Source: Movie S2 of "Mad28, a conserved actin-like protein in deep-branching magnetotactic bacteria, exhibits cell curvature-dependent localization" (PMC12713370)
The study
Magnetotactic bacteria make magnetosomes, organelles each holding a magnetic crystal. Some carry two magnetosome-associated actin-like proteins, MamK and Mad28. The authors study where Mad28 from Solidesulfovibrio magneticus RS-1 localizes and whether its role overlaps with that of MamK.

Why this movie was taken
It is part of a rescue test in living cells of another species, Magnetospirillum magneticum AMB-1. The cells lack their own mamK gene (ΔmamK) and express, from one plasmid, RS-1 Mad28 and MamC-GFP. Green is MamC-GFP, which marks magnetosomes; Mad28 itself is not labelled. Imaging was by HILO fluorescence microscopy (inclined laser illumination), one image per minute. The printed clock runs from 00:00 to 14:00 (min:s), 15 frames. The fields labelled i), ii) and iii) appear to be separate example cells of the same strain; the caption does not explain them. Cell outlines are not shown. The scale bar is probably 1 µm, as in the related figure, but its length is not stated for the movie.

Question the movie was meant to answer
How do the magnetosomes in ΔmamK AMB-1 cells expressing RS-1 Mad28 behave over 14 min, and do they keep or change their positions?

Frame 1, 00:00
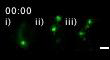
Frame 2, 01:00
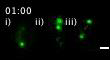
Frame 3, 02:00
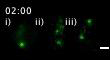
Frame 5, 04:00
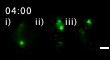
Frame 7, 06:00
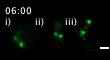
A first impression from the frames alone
Two mobility classes of magnetosome signal coexist in one cytoplasm. Seen: cell i's main cluster stays within about 0.2 µm per step, with no sustained drift, and cell iii's upper group is similarly steady, while other MamC signal in the same cells moves, fades and re-forms. Established: in ΔmamK cells larger, brighter clusters diffuse more slowly. Inference: either size sets mobility, or only some magnetosomes are tethered (patchy Mad28 filaments, a polar attachment, or the MamK-like actin). In cell iii the partner is sometimes of similar brightness to the steady group (for example 01:00 and 12:00) yet still moves more, which weakens a pure size explanation, although focus also affects brightness.

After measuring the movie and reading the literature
Still and moving magnetosome groups share one cell
In two of three filmed bacteria lacking MamK but given Mad28, one clump of magnetic organelles stays nearly put while other labelled signal moves, a mixed behaviour the authors already count and find even more often without Mad28.

Not testable here: what causes the difference. There is no empty-vector movie, Mad28 is unlabelled, and distance from the pole cannot be matched.

AMB-1 normally holds its magnetosomes in line with the actin-like protein MamK; without it they drift. The movie asks whether Mad28 can hold them. The first reader noticed one steady group beside moving signal.

That is seen in 2 of 3 cells, and a moving partner can be tracked in only one. In cell iii the upper focus scatters by 0.061 µm and the lower by 0.241 µm, with the lower step larger in 14 of 14 intervals. Their separation, immune to whole-cell drift, varies by 0.239 µm against 0.022-0.035 µm in seven of seven pairs of MamK-held foci. In cell i the main focus scatters by 0.088 µm while dim maxima shift. 'Two mobility classes' is wider than this: the data are two steady foci and one mobile one.

One result went against my first reading. The raw scatter in the MamK movie was mostly shared motion; internal jitter there is 0.015-0.025 µm. I cannot say the steady foci are as still as anchored ones.

Size as a cause is established in outline. Taoka et al. 2017 (PMC5550748), same mutant, label and microscopy, reported that small foci move while larger bright ones stay or move slowly. Here too the steady foci carry more integrated signal on average (2542 and 2091 versus 1433). Yet in cell iii matched integrated signal leaves median steps of 0.319 versus 0.086 µm, with five and four steps and some overlap, so size alone is doubtful rather than excluded. Published diffusion values would predict larger displacement than seen, but confinement is not accounted for.

Patchy Mad28 tethering is weakened by the paper's own control: the mixed class fills about 86% of empty-vector cells and about 70% of Mad28 cells (read by eye), and Fig S5A row 3 shows a still bright end focus with moving signal and no Mad28. Trapping at a cell end or the MamK-like protein present in ΔmamK remain possible.

Fig 3B displays this behaviour in these same cells and Fig 3C counts it. The supplementary .doc could not be opened. The finding is correct, already in the paper, and has a close published precedent; one matched pair in one cell is all that is left. A decisive test would compare mobility at matched integrated brightness and distance from the pole in empty-vector, Mad28 and mamK/mamK-like double-mutant cells.

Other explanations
1) Patchy Mad28 tethering, about 8%. For: Mad28-Dendra2 forms filaments in AMB-1, and fully static cells rise from about 1% to 9% with Mad28. Against: the mixed class is commoner without Mad28. Untested: Mad28 position in these cells.
2) MamK-independent anchor (endogenous MamK-like or membrane link), about 12% as main cause. For: MamK-like is transcribed and filaments are seen in ΔmamK. Against: no direct evidence; the earlier support from the S1 yardstick is withdrawn.
3) Trapping at a cell end irrespective of size: overlaps with the best explanation. For: end position in Fig 3B rows 1 and 3 and Fig S5A row 3. Cannot be separated from size with two cells.
4) Focus change, drift or compression as the whole cause, under 5%. Against: drift-free separation changes about seven times more than the largest S1 pair value. These effects may still explain the dim signal fading and re-forming in cell i.

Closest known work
Nearest: PMC5550748 (opened), same species, mutant, label and microscopy; states that small foci move while larger bright ones maintain position or move slowly, and plots D against intensity. Differs: no Mad28, and no matched-brightness pair within one cell in the passages read. Left as new: only one matched pair in one cell, too little to claim.
PMC12713370 (source, opened): classifies and shows the mix in these cells.
PMC2818848 (opened): MamK-like in ΔmamK; possible anchor, no mobility test in passages read.
PMC9512821 (opened): McaA/McaB and MamK-dependent positioning.
PMC10653835 (opened): other Mad28 orthologs complement MSR-1 mamK mutants.
PMC12748827 (opened): mad28 and mamK deletions in RS-1, by TEM in passages read.

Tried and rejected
Claim that steady foci are as still as MamK-anchored ones: withdrawn, because S1's raw scatter was mostly shared motion. Cell i second-focus tracks: failed. First cell iii lower track: jumped to the upper focus at 10:00, redone. A check crashed. S1 ninth focus (37,100): 0.25 µm, a dim spot that tracked poorly and was left out of the pair test. Low-magnification pattern correlation: S3 lag-10 0.85-0.92 and S4 0.81-0.91 overlap; it shows no strain difference, was not validated on a visible mover, and is not used as a negative. Cross-cell drift correction in S2: displacement correlation -0.17 and 0.16, so no shared drift could be removed.

